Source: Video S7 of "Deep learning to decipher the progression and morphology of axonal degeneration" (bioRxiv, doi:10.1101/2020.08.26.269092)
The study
The authors grow primary cortical neurons from embryonic (E14) CD1 mice in a microfluidic device whose microgrooves separate axons from cell bodies. They expose the axons to hemin, a product of red blood cell breakdown, to model hemorrhagic stroke in vitro, film them, and use a neural network (EntireAxon) to segment the images and follow axon shape.

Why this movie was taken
It is one of several close-up examples used to describe how axon shape changes under hemin. Axons were treated with 200 µM hemin. Left: label-free phase contrast, with the clock and scale bar. Right: the network's segmentation of the same field, which assigns each pixel to a class: background (black), axon (dark grey), axonal swelling (intermediate grey) or axonal fragment (light grey). The mask is a computer prediction, not a stain. Frames are 30 min apart; the printed clock runs from 2.0 to 24.0 hours. Scale bar 20 µm.

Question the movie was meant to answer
How does the shape of individual axons change over a day in hemin, where along them, and when?

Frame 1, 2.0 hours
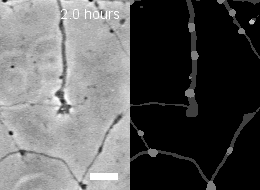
These are the distal axons of mouse cortical neurons, cut off from their cell bodies by microgrooves, so everything seen here depends on transport from out of view. Microtubules carry mitochondria, vesicles and membrane along each shaft to the tip, where an actin-rich growth cone explores and adheres. Hemin is a potent oxidant of cultured cortical cells (PMC521072), and its toxicity is thought to come from the iron it releases (PMC5440571). The experiment asks where and when that injury shows as swelling, retraction or breakage.

At 2 hours the axons are still largely continuous. The central axon, about 2 µm wide, runs unbroken to a ruffled, spiky ending that looks like a growth cone, sitting across a much thinner neurite. A second process narrows at a smoother spindle, with at most a faint thread beyond it, and a thin neurite network joins at branch or crossing points.

Local thickenings are already present, especially just behind the central growth cone and along the thinner axons. They could be early hemin swellings with stalled cargo, or ordinary varicosities and crossings: vehicle-treated axons in the same study carry similar thickenings while they keep growing, so a thickening alone is not evidence of injury. The network also marks swellings on the central shaft where phase contrast shows only slight widening, so its calls there need caution. Almost nothing is classed as fragment, so disintegration has hardly begun.

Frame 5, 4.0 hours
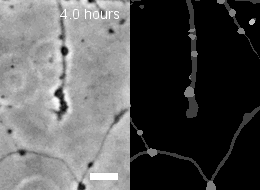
Hemin-exposed axons are now deforming locally, and the thinnest ones are losing their continuity. On the central axon, a swelling appears by 2.5 hours and grows into a rounded bulb 5–6 µm across, while the shaft on its growth cone side thins from about 2 to 1.5 µm. The cytoplasm is probably being redistributed as the cytoskeleton weakens or transport jams, though osmotic swelling could contribute. A smaller knob higher on the shaft slides about 9 µm toward the growth cone while the bulb starts moving the other way after 3.5 hours, so the two converge.

The growth cone condenses from a ruffled ending into a dense, irregular mass with few spikes, suggesting loss of its spread, actin-supported form, without net retraction. The thin neurite touching it is continuous at 3 hours but reduced to beads by 3.5, through breakage or rapid detachment. The network marked the bulb before it was visible and erased this neurite before it broke, so its mask may blend neighbouring times.

On the lower right process, a swelling travels roughly 13 µm toward the branch point, mostly after 3 hours. Beyond the spindle, the faint thread becomes a clear shaft between 3.5 and 4 hours, by outgrowth or by filling, so this process can still extend or feed its far end.

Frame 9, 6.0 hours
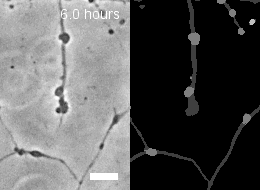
The swellings on these hemin-treated axons prove mobile: contents are being redistributed along shafts that still hold together. The central bulb travels about 10 µm away from the growth cone between 4 and 5 hours, meets the knob, which has stopped, and stays there, forming a lobed body about 8 µm across. Cargo or fluid probably shifts along a weakened shaft. At 6 hours the thick bodies on the central axon all look paler together, including the ending, so this is more likely focus than a change in their contents.

The growth cone sends out fine spikes at 5 hours, so it keeps some protrusive activity, but by 6 hours it has become rounded lobes with one trailing thread.

Below, the branch-point swelling vanishes after 5 hours and a spindle appears along the left branch, probably the same material, moving about 20 µm per half hour. The right-hand process swelling reverses after 4.5 hours and moves away from the branch, fastest between 5.5 and 6. Above it, the spindle puts out a short side spike at 5 to 6 hours, while the shaft beyond pales. Mobile varicosities also occur on growing vehicle-treated axons in the same study, so these need not be damage. The mask misses both travellers, as expected if it averages over time.

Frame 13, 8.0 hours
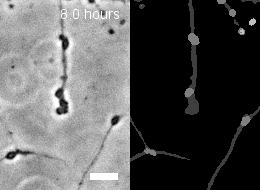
The hemin-treated network is now losing continuity. The thin branch separates from the lower right process between 6 and 6.5 hours, soon after the spindle has left the branch point. About 20 µm of it disappears at once, leaving a tapered free end that barely retracts further by 8 hours, so cytoskeletal failure followed by recoil and loss of adhesion are both possible. The mask removes this link only gradually.

The spindle on that branch moves away from the break, passes the junction with the side neurite by 7 hours and drifts back slightly by 8. Such reversals suggest motor-driven movement or shifting fluid rather than one-way retraction.

On the right process, the small mobile swelling disappears by 6.5 hours, probably merging with the upper spindle. The spindle slips about 5 µm down its shaft at 7.5 hours and is back by 8, when it has rounded up and its onward connection has faded. It too can shuttle both ways.

The central axon's bulb shifts about 3 µm toward the growth cone, leaving a knob behind. The growth cone has lost its thread and stays lobed, with no spikes visible.

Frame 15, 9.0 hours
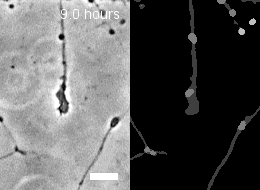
The central axon delivers its large swelling to its ending, so despite hemin the shaft still allows bulk movement. The lobed body splits: a dark knob stays in place while the larger bulb moves about 17 µm toward the growth cone by 8.5 hours. By 9 hours it is gone from the shaft and a new thickening adjoins the ending, so it has probably merged there. The ending now looks flatter and more angular, with short tip spikes, perhaps because added membrane and cytoplasm support partial re-spreading.

The severed branch now withdraws clearly, its dark part shortening from a long taper to a short stub near the junction, with only a faint trace beyond. Lost adhesion or cytoskeletal tension could pull it back, or its contents could drain toward the junction and leave an emptied strand. The left-branch swelling disappears as one appears on the side neurite and moves away from the junction, probably rerouted material.

The mask follows the withdrawal but misses both travelling swellings.

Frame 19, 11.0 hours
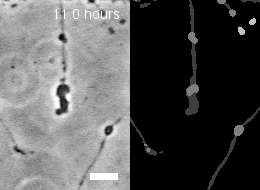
The central axon is draining and beading while its ending condenses into a bulb, an early step toward disconnection. The ending loses its spikes by 9.5 hours, so the re-spreading I suggested was at most brief. A round bleb buds from its tip by 10 hours, then its shaft-side end swells to about 9 µm by 11. Meanwhile the adjoining shaft fades to a beaded thread and the neck is barely visible. Axoplasm probably moves into the ending as microtubules fail, while a weakened actin cortex permits blebbing. The stationary knob also gains a second lobe. The mask marks the bulb but still draws a sturdy, continuous shaft.

At the severed branch's junction, the lower left arm disappears within half an hour, leaving an elongated stub on the remaining arm.

The right process's spindle slides about 7 µm down its shaft and rounds up. A thin thread trails behind it, so the connection I thought was fading may persist, or this is a retraction strand.

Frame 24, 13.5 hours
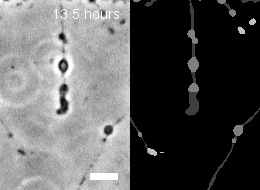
The central axon now expels material from its ending, reversing the inflow I described at 11 hours. The shaft-side bulb stretches toward the shaft by 12 hours with a paler bleb beside it. By 12.5 it has drawn out into a spindle, which separates and moves about 8 µm toward the cell body by 13.5. A lobed remnant stays in place, joined by at most a faint thread. This could be a retraction bulb pulled back by cortical tension while the old growth cone remains stuck down, or another mobile swelling. The shaft above is only a thin, faint strand with a few beads, and transport along it is probably failing.

The right process follows a similar course: its spindle stops sliding and rounds up, a small bead forms beside it, and the shaft below breaks into faint beads, probably as microtubules fail.

At the severed branch, beads travel along the remaining arm while the stub becomes isolated. The mask progressively reclassifies the stub as a fragment, yet still draws the other shafts as continuous.

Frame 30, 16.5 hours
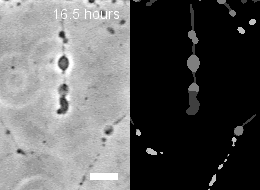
The system shifts from moving its contents to standing still and falling apart. The central bulb drifts only about 2 µm more toward the cell body, almost all by 14 hours, then stops and stays between 7 and 8 µm wide as its interior becomes more even. The small bead on the thread above it fades to a faint speck by about 15 hours. With so little shaft left, transport has probably nearly ceased.

The right process's swelling turns paler, by about a third, and patchier from about 15 hours without clear enlargement. Loss of cytoplasm through a leaky membrane is a plausible cause, with internal breakdown or dilution as alternatives. The lobed remnant on the central axon also pales, but less, and even the knob dims as the whole field loses contrast, so only the right swelling's change stands out clearly.

Below the right swelling, the strand stays in place as separate beads. The mask opens gaps by 15 hours and labels them fragments by 16, catching up with beading already visible at 13.5. Such breakup fits cytoskeletal disassembly, not retraction. The mask also declares the left bead a fragment, though a faint thread still seems to reach it.

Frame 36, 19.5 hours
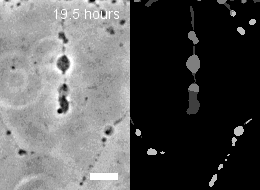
The hemin-treated axons now barely move but keep decaying in place, each remnant at its own pace. The central bulb stays where it stopped, yet slowly widens from about 8 to 9 µm, and its fairly even interior turns slightly mottled. Water entry through failing ion pumps is possible, but the bulb does not pale as it widens, so flattening is about as likely. The mottling may be clumping organelles. Because the bulb stays dark with a strong halo, it has probably kept most of its contents.

The old growth cone remnant does not retract. Its shaft-side part stays pale around a dark clump, while the round bleb that budded from its tip at 10 hours is still attached, unmoved, as a compact dark bead, so its membrane is probably still sealed. The knob loses its smooth round outline and becomes irregular.

The right swelling remains a pale body with a dark spot. The mask calls it a fragment from 17 to 17.5 hours, wavering at 18, although its size and position hardly change and a stretch of shaft still reaches it; this is probably reclassification, not a new break.

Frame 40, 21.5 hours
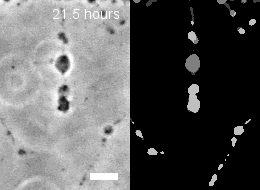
The central bulb begins to clear while the axon around it probably passes from a thinly linked chain to separate, stationary bodies. At 20 hours the bulb is still evenly dark; from 20.5 its body pales, leaving one dark clump toward the cell body and a smaller one at its opposite end, as it widens from about 9 to between 10 and 11 µm. Water entry diluting the cytoplasm would fit, with organelles gathering into the clumps. Its halo stays strong, so it has not burst.

The network loses most of the thread below the bulb at 20 hours and shrinks the one above to a speck by 21.5; phase contrast shows only traces of either, though softer focus could hide a fine membrane strand. Cytoskeletal breakdown followed by membrane pinching or rupture would cut these last links.

The old growth cone keeps condensing: its tip bleb is drawn into a compact mass, shortening it by about 1 µm, while its shaft-side part stays pale around a dark clump. Residual cortical tension could do this. The mask turns this remnant into a fragment between 20 and 21.5 hours, then most of the knob. Their outlines change little, so lost connections probably drive those calls. The right process and left beads stay put.

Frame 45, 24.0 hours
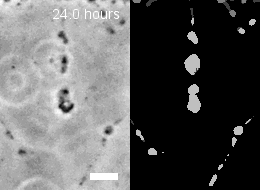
The central bulb, the largest swelling left on this hemin-treated axon, goes through what looks like swelling followed by lysis. The clearing already under way deepens from 22 hours: its interior becomes nearly as pale as the background around two dark clumps, and it widens to about 12 µm by 23.5. Its halo weakens from 22.5 hours and is down to roughly 60% by 23, so it is probably losing dry mass, or being diluted, before it gives way. This strengthens the case for water entry through a failing membrane. Between 23.5 and 24 hours the rounded body vanishes, leaving a narrow residue along the old axon line. The membrane has probably ruptured, releasing soluble contents while organelles and cytoskeletal debris stay stuck down; detachment of the swollen part is less likely. In injured sympathetic axons, swellings likewise grow, rupture and release their contents (PMC7508847).

The old growth cone stops simply condensing: its dark mass develops a bright centre by 23 hours, becomes a ring, then a cup open toward the shaft. A vacuole that bursts would fit, as would a curling membrane remnant.

The mask calls the bulb mostly fragment from 22 hours, before the collapse, yet still draws its full outline at 24. The knob and side processes barely change.

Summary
Distal cortical axons, separated from their cell bodies, depend on microtubule transport and an intact membrane. In hemin, these axons passed through overlapping phases. At 2 hours most were continuous, with some thickenings. By 4 hours a central bulb had formed beside a thinning shaft, the growth cone had condensed, and the thinnest neurite had broken into beads. From about 2 to 14 hours swellings travelled, reversed and merged, while a side branch separated by 6.5 hours and later withdrew. The central axon delivered a swelling to its ending around 9 hours, became a beaded thread by 11, and sent a bulb back toward the cell body by 13.5. After about 14 hours movement nearly stopped and the remnants decayed in place. The central bulb widened from about 8 to 12 µm, began clearing at 20.5 hours, lost much of its halo by 23, then collapsed between 23.5 and 24. Failing transport, cytoskeletal breakdown and finally membrane rupture would explain this order, but none was measured directly.

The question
The movie answers this partly. Shape changes began locally: bulbs on the central shaft and behind its growth cone, with early breakage in the thinnest neurite (2–4 hours). Swellings moved and merged (2–14 hours), shafts thinned and beaded (10–16 hours), and isolated bodies persisted or collapsed (19.5–24 hours). Breakdown was asynchronous: one branch withdrew, whereas the right process fragmented in place. The authors present this as their example of swelling degeneration, beside granular, retraction and transport forms, yet this one field also shows moving swellings, a withdrawing branch and beading. The frames at 8, 11, 19.5, 20.5 and 24 hours show the sequence best. Vehicle-treated axons in the same study kept continuous shafts and growing tips for 24 hours, although they too carried swellings, some mobile; so breakage and collapse, not swelling or its movement alone, set the hemin axons apart. With few axons and no first two hours, the movie cannot establish what is typical. The mask changes more smoothly than the axons do, missing travelling swellings and both leading and lagging breaks, so its timings are approximate to an hour or more.

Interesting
First, large swellings moved in both directions and merged (2–14 hours), so swelling did not immediately mark a fixed blockage. They could be cargo carried by motors or axoplasm pushed by tension. I am confident of the movement, not the cause. Faster imaging of labelled mitochondria, microtubules and membrane, with motor inhibitors and vehicle controls, would separate these.

Second, the central bulb outlasted most of its shaft by hours, paled over about three hours, then collapsed within one frame interval. Delayed osmotic lysis is likely, though detachment is possible; in injured sympathetic axons, calcium-rich swellings rupture and release material before the axon breaks up (PMC7508847), whereas here the shaft had already gone. A membrane-impermeant dye, cytosolic GFP, a calcium reporter and changes in medium osmolarity could test it.

Third, the old growth cone stayed in place while its shaft decayed, whereas the severed branch withdrew. Adhesion and tension may decide whether an injured axon retracts or fragments; this is tentative. Laser cutting on substrates of different adhesiveness, with actin and microtubule reporters and with or without hemin, would test it.

